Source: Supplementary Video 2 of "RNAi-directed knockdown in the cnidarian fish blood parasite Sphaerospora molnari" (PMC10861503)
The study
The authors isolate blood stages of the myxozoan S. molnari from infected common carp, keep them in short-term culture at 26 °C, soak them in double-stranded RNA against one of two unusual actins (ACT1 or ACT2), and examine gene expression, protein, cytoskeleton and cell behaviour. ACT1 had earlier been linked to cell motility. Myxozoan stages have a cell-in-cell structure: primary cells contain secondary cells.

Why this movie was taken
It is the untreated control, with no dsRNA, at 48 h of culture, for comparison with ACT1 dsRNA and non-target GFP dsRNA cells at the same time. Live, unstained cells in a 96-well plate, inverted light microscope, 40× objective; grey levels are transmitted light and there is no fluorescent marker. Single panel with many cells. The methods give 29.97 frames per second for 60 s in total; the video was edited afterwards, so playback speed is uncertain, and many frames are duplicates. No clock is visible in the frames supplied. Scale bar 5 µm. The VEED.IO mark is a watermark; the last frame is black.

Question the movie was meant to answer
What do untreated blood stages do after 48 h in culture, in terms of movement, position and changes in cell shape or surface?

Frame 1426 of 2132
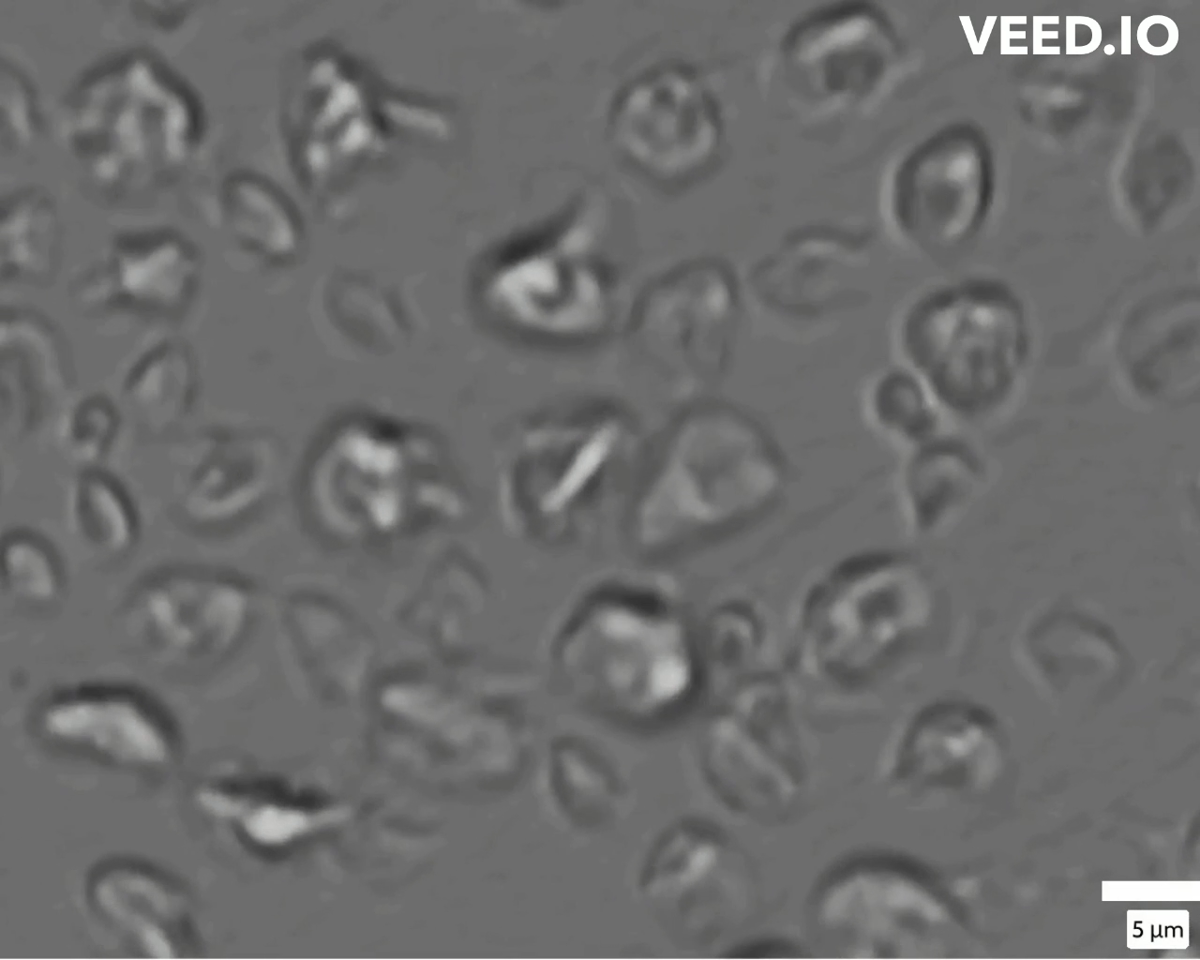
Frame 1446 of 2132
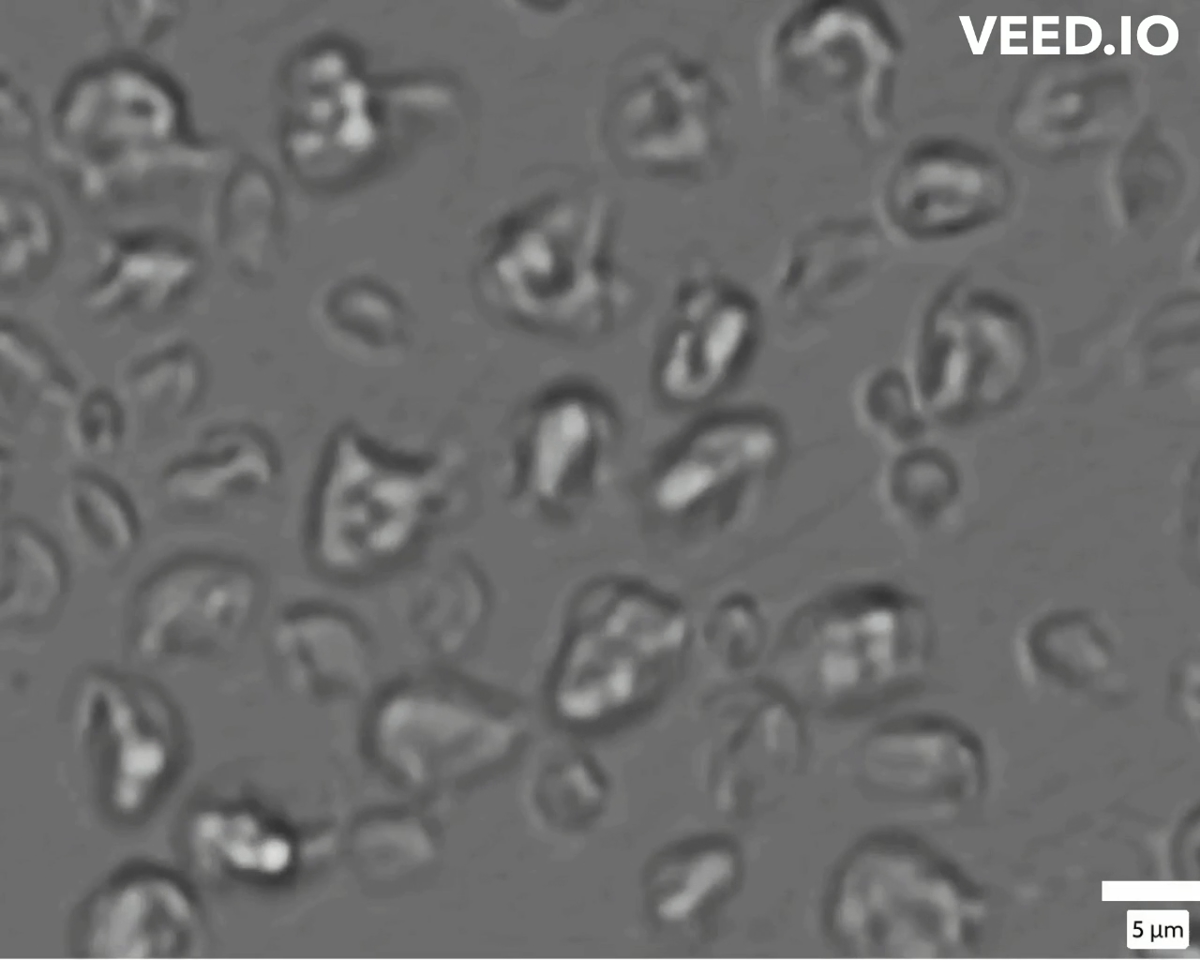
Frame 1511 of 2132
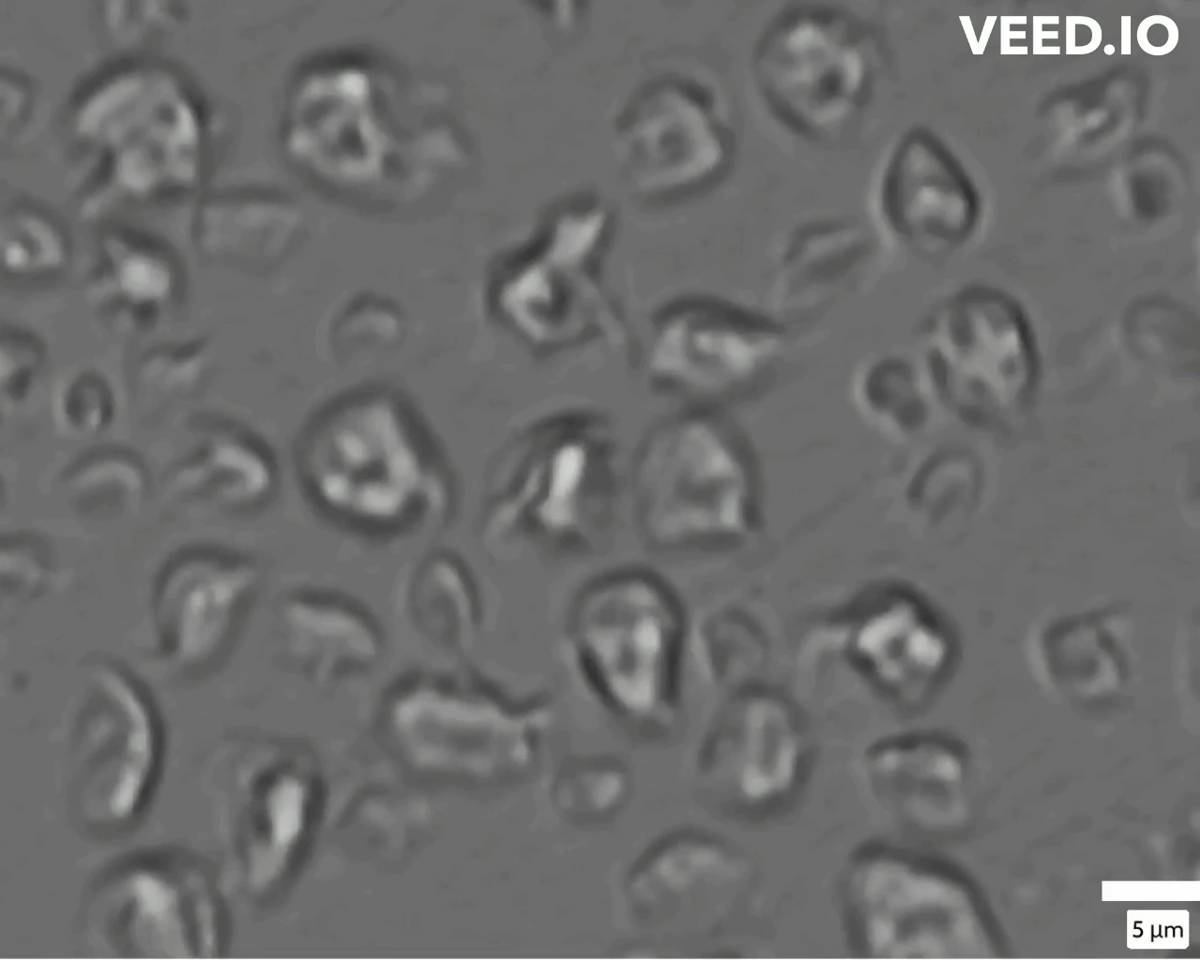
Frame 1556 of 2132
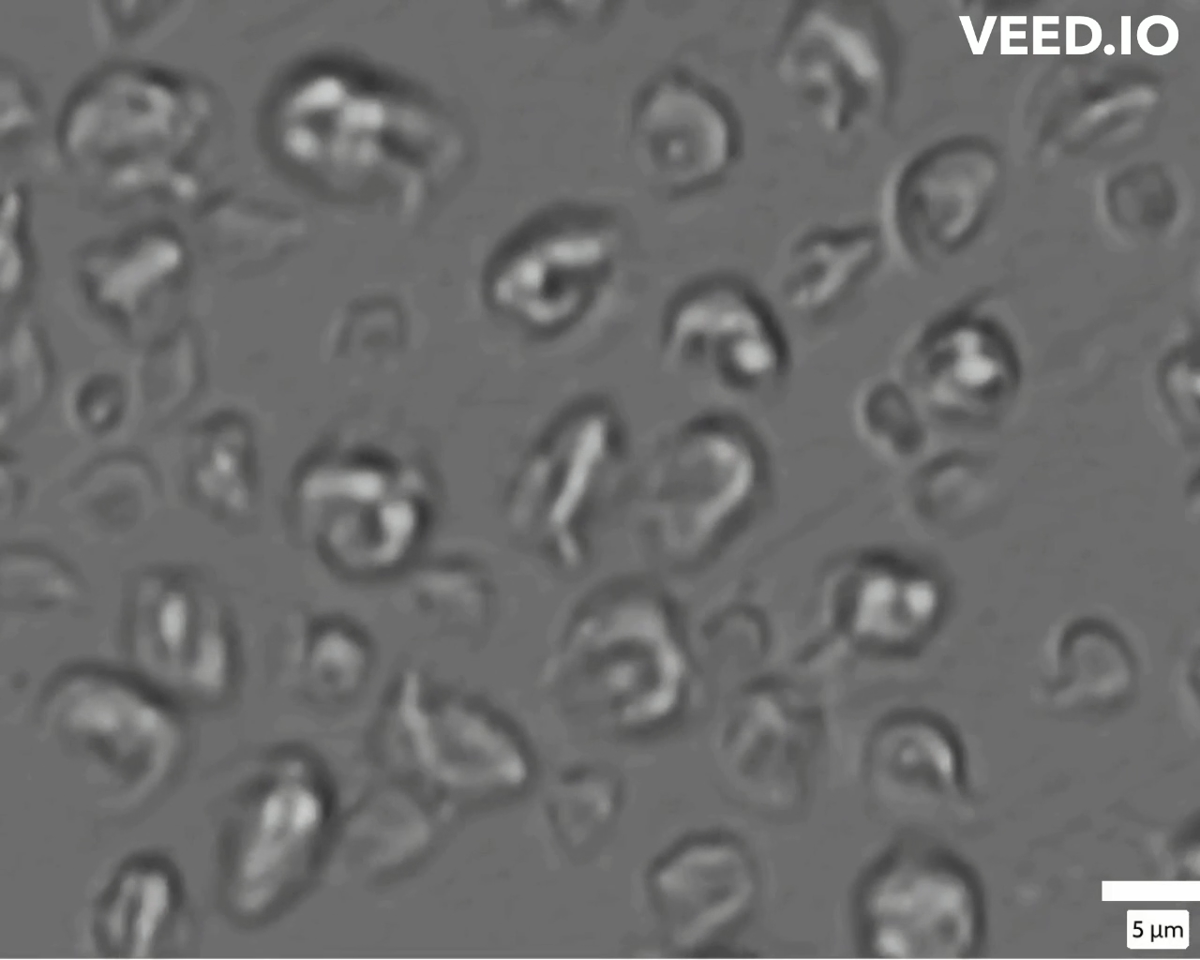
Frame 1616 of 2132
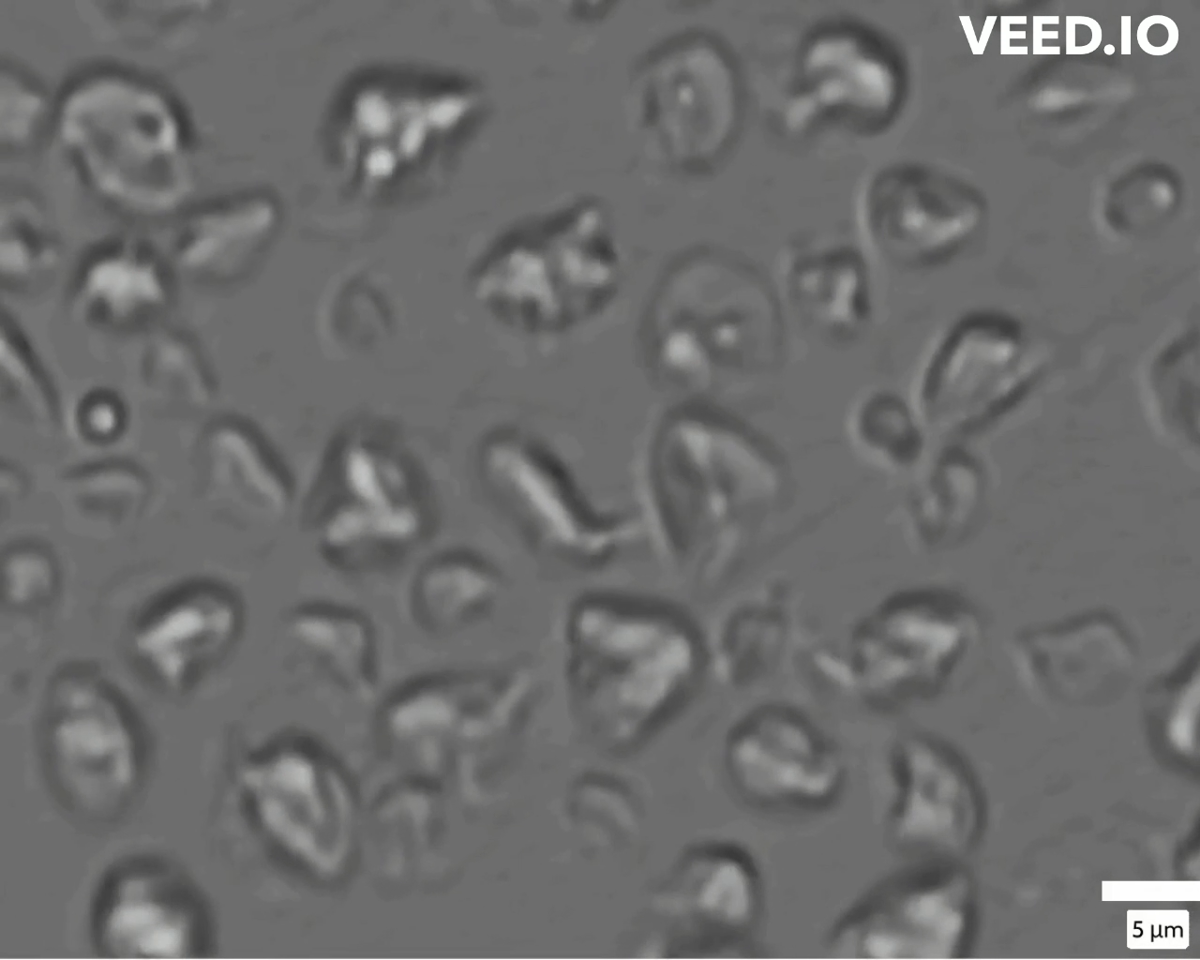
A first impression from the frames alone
A cell changes from face/edge alternation to long-lasting rocking with its bar-like edge in view. Seen: before about 1380 this cell passes between bars, lobed blocks and faint polygons. From 1379 to 1426 the bar turns a long way. In almost every later sampled frame up to 1803 it still shows a narrow bar, ridge or L, tilting one way then the other about one preferred axis (for example 1538 versus 1556, and 1616 versus 1791). It opens into two ridges only near the end. Full tumbling should regularly show the broad face. Inference: the cell may have entered a distinct rocking state, either because opposing folds alternate or because a sheet standing on edge is held by a contact or by the well floor. Alternatively, the bar is a fixed crease on a cell that is not edge-on.

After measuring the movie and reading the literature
One parasite cell swings a persistent bright bar
In one untreated fish-blood parasite a bright bar stayed in view and swung back and forth for about a fifth of the clip, but the swings could not be told from random drift and similar bar phases came earlier, so a new "rocking state" is not shown.

Blood stages of S. molnari tumble on the spot by raising and resorbing folds on the primary cell. The first reader saw one untreated cell leave this behaviour near frame 1380 and rock with a bar-like edge in view. The two tests this needs come first. A restoring angle was tested and not found. Membrane imaging, which alone could say what the bar is, does not exist for this cell.

The sighting itself holds for one cell. At every kept frame, a bright bar turns far round between 1361 and 1397 and then swings repeatedly about a near-vertical axis. At 1425-1804 a bar is scored in 96% of 95 frames with angular order 0.72, against 68% and 0.36 at 541-1360. It is the only confirmed case among 17 usable tracked cells to combine long bar presence with alignment, although 10 of the 17 reach similar alignment alone.

The change of state does not hold. Bars near the same axis filled 78% of frames at 541-900, another bar phase came at about 1153-1225, and persistence rises gradually. Angular order is no greater than expected from a random walk built from the cell's own steps (p = 0.11-0.32). Two measurements lean the other way: the angle spread is flat between lags 4 and 8, and the regression slope is slightly restoring. The test catches fast restoring motion in 85-100% of simulations but slow in only 15-36%, so weak confinement remains possible.

The sheet-on-edge reading is weak. The bar often lies inside a wider outline, forks, becomes an L or opens into two ridges. A ridge on a plump cell fits better, as in the paper's SEM and ACT1 staining, but this is inference; transmitted light cannot exclude an internal boundary.

Elsewhere, two ACT1-knockdown cells at 48 h show long bar phases and one GFP cell keeps a lobed axis. The 24 h hits that were viewed were false, so those movies do not test the point. One movie per condition supports no frequency comparison.

The nearest paper opened, PMC5159882, already describes folds, reversals and cells staying on the spot without attachment. What is left is one unusually persistent example. The source calls this movie normal tumbling.

Separately, Supplementary Videos 3 and 6, labelled GFP 48 h and untreated 24 h, contain the same footage (correlation 0.98-0.99 at five of five times), which the authors should check.

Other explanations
1. Genuine rocking with a preferred angle (alternating folds): about 10%. For: order 0.72, repeated reversals, flat angle spread at lags 4-8. Against: p = 0.11-0.32 versus random walk; spread grows again to 1943 deg2 at lag 48; gradual onset; large swing after 1805. Power is low for slow restoring.
2. Thin sheet standing on edge, held by the floor or a neighbour: about 8%. For: narrow bar, near-constant spot. Against: wider outline, forks and L shapes; published cells do not attach to the well or use it for traction. Contact was not measured.
3. Internal boundary, such as between secondary cells: about 7%. For: persistence, L and double-ridge shapes. Against: it changes shape within a few kept frames. Not separable without a membrane stain.
4. Imaging or editing artefact: below 3%. Neighbours change independently and frames in the episode are not repeats.

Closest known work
Nearest: PMC5159882 (opened), which defines membrane fold induced tumbling: folds on several sides, retraction in 0.5-1 s, continually changing rotation direction, cells staying on the spot without attachment. Same: folds, reversals, position. Left as new: only a single-cell record of a long bar phase on a wandering axis, which the passages read do not describe; its video was not seen.
PMC10861503 (source, opened): folds without axial motility after ACT1 knockdown; similar appearance in places, but given as a treatment effect.
PMC8833907, PMC6501462, PMC7296530 (search openings only): isolation, immunity, transcriptome. A search for rocking of unattached cells gave nothing close.

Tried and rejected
First montages cut off the cell and were redone (then 8, 9). Footprint area and aspect were rejected. The reverse track jumped to another cell before about frame 540, so earlier frames were judged only by eye. Checks printed nothing; the analyses were rerun in smaller pieces. The tracker covered 14-22 cells per movie, not all cells. Of the automatic hits, 7 were viewed: 4 were immobile or dark bodies (1 here, 3 at 24 h) and 3 were motile cells. Nine further hits were not viewed. Swing ranges above 180 deg in a check are unwrapping errors.

